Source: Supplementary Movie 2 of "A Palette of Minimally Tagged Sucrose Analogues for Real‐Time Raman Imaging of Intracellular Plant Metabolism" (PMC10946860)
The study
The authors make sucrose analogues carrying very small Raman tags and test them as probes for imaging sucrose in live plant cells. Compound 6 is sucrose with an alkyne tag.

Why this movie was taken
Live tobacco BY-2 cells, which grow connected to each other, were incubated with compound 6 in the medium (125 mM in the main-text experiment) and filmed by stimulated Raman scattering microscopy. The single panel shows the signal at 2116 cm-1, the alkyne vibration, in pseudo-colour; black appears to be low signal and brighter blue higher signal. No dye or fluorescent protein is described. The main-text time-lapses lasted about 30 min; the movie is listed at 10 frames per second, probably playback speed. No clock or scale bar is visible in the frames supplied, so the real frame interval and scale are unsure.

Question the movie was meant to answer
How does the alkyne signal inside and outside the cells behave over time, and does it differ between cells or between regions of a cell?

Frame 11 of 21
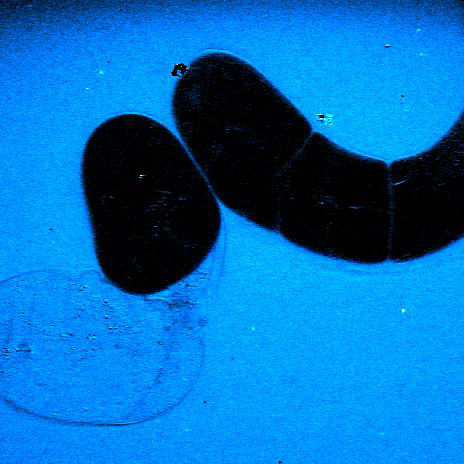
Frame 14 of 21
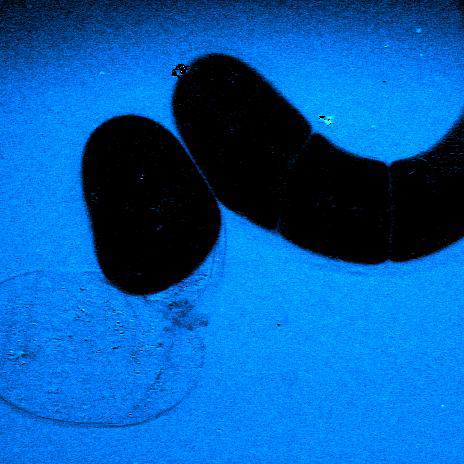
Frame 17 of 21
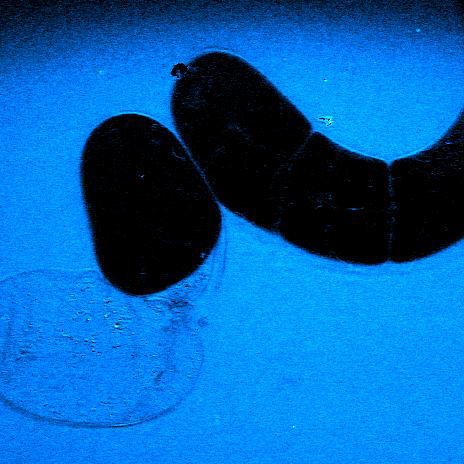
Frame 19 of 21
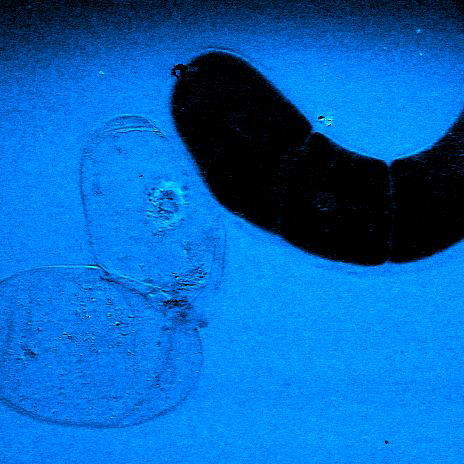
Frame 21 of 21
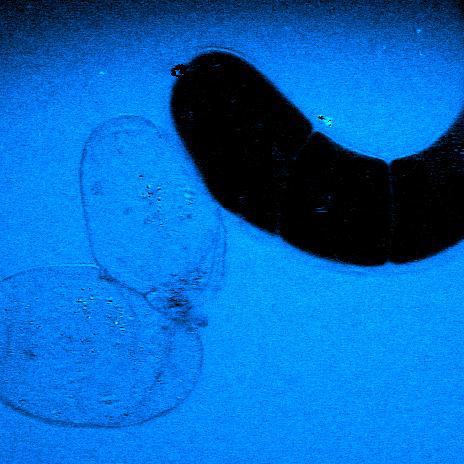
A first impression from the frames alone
Protoplast detaches while still largely excluding the analogue, then loses the barrier completely. Seen: in frame 18 the protoplast edge stands off the wall, the gap carries medium-like or higher signal, and the interior is only about a fifth of the medium. By frame 19 the interior matches the medium. In frame 18 the interior is nearly uniform with a sharp edge, so entry is limited at the boundary rather than by mixing inside. Known: protoplast retraction is a recognised feature of several kinds of plant cell death, and a turgid protoplast cannot leave the wall without losing volume. Inference: the cell may first leak its own ions and water through a membrane that still restrains sucrose, and rupture only afterwards. This would be a two-step failure in which small solutes leave before sugar enters. The signal-filled gap also shows directly that the wall admits compound 6. Refraction may exaggerate the gap's brightness.

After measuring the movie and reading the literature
A plant cell shrinks as sugar floods in
In one cultured tobacco cell that had kept a tagged sugar out, the sugar suddenly filled the cell and the living contents drew back from the wall at two ends at about the same time, but a single in-between frame cannot show which came first.

A turgid plant cell presses its protoplast against the wall. The finding says that one BY-2 cell let go of its wall while still holding out most of an alkyne-tagged sucrose, and only then lost the barrier, so that small solutes left before sugar came in.

That order cannot be tested here. There is one intermediate frame, no ion, volume or membrane reporter, and no known frame interval. It is seen cleanly in 0 of the 2 cells that fill.

The event itself is real in this cell. The interior is at most 1.3% of the medium for 17 frames, 17.7% in frame 18 and 100.6% in frame 19. None of three file cells rises and drift is under a third of a pixel. A retracted inner outline is plain in frame 19.

Frame 18 is weaker than stated. The edge moved in beyond its earlier variation in 3 of 9 directions, at the top-left and bottom. The brightest line in the 'gap' is well above medium and lies between dark lines, so it is a fringe, and a weaker one was there in frame 16. Off-resonance images are subtracted, so a moving cell could make such pairs. The boundary is softer than before, not sharp. Earlier exclusion is an upper bound, since black is clipped.

Evidence points both ways on timing. A steady leak would have to start within 0.07 frame before frame 18, which leaves room for a late rise in permeability. The bottom wall had hardly moved in frame 18, which sits badly with simple turgor loss and favours a fringe contribution. Cell 1 is 26% full with no wide gap at its right end, and its inner outline comes only above 80%; yet a thin bright band along its bottom could be a narrow gap, and its start is not filmed.

The paper shows this cell before and after as vacuolar accumulation and does not mention detachment. Shrinkage with loss of membrane integrity is known in BY-2 cells, ion efflux as its driver is reviewed, and retraction after vacuole collapse has been filmed in lace plant.

I read this as barrier failure in one cell, with retraction and sugar entry overlapping; the cause is untested. Its use is as a caution that filling in this cell may mark death, not uptake. Faster imaging with a membrane dye, propidium iodide and an ion reporter would settle the order; an unscanned field would test laser damage.

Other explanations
1. Two-step failure, ions and water first, sugar later (about 13%). For: partial retraction at 18% fill; the jump to 100% is faster than a steady leak usually gives. Against: 0 frames with retraction and no entry. Cell 1 gives only weak counter-evidence: at 26% fill there is no wide gap over the right end, and the inner outline 30-40 px in first appears in frames 4-5 at 82-86%. But a bright band about 3 px wide lies inside its dark wall line along the bottom in frame 1 (0.86-0.88 of medium, interior about 0.3), which could be a narrow gap or a fringe, and its earlier history is not filmed.

2. The frame-18 gap is mainly a fringe from refraction or subtraction (about 15%). For: off-resonance images are subtracted in the Methods, so a moving cell can give bright-dark pairs; the line is above medium; a fringe is present in frame 16; the wall is not yet displaced at the bottom. Against: 3 of 9 edge shifts exceed past variation, and the outline is clear in frame 19. Whether these frames were corrected singly is not stated.

3. Plasmolysis by added sugar, then lysis (about 4%). The outline does drift, mean radius 75.9 to 79.2 px over frames 5-15, outward, not inward; 0 of 3 file cells retract visibly, though only file cell B gave a usable edge measure (<=1 px).

4. Transporter uptake as the authors read it (about 3%): does not by itself explain the retraction or loss of structure.

Laser damage as the cause is open, not a rival to the order: no unscanned field is shown.

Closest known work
Nearest: PMC8117276 (opened). Heat-shocked BY-2 cells: only Sytox-positive cells shrink, and shrinkage coincides with instant, irreversible loss of plasma-membrane integrity. Same: cell line, shrinkage tied to barrier loss. Differs: heat, dyes, earliest check within 10 min, no sugar-sized tracer. Left as new: one cell in which entry of a tagged sugar and retraction are caught part-way, order unresolved.

PMC7604285 (opened): review. Ion efflux drives shrinkage in plant cell death, so the first step of the two-step idea is in print; no sugar entry.

PMC4302576 (opened): lace plant. Membrane retraction after tonoplast collapse in some induced deaths, absent in others; no permeability tracer.

PMC4844282 (not opened, abstract): plasmolysis detaches the living protoplast on turgor loss.

PMC8048481 (not opened): English edition of the source paper.

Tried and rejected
Gain step and drift: rejected. My first draft said edges normally move <=1 px and the outline was steady to 1-2 px; a check shows larger changes (maxima 1.6-3.2 px, 7.7 px at 120 deg) and a slow outward drift of about 3 px, so both statements are withdrawn. My first draft also said cell 1 has no gap; this holds only for its right end. The first draft counted 7 searches; there were 8. Core ratios from the merged mask were discarded and redone. Edge traces of file cell A were unusable. The frame-18 top-to-bottom fall cannot serve as a filling clock because scan direction, dwell and interval are unknown. A slight dip just outside the cell in frame 18 lies among fringes, so no claim.

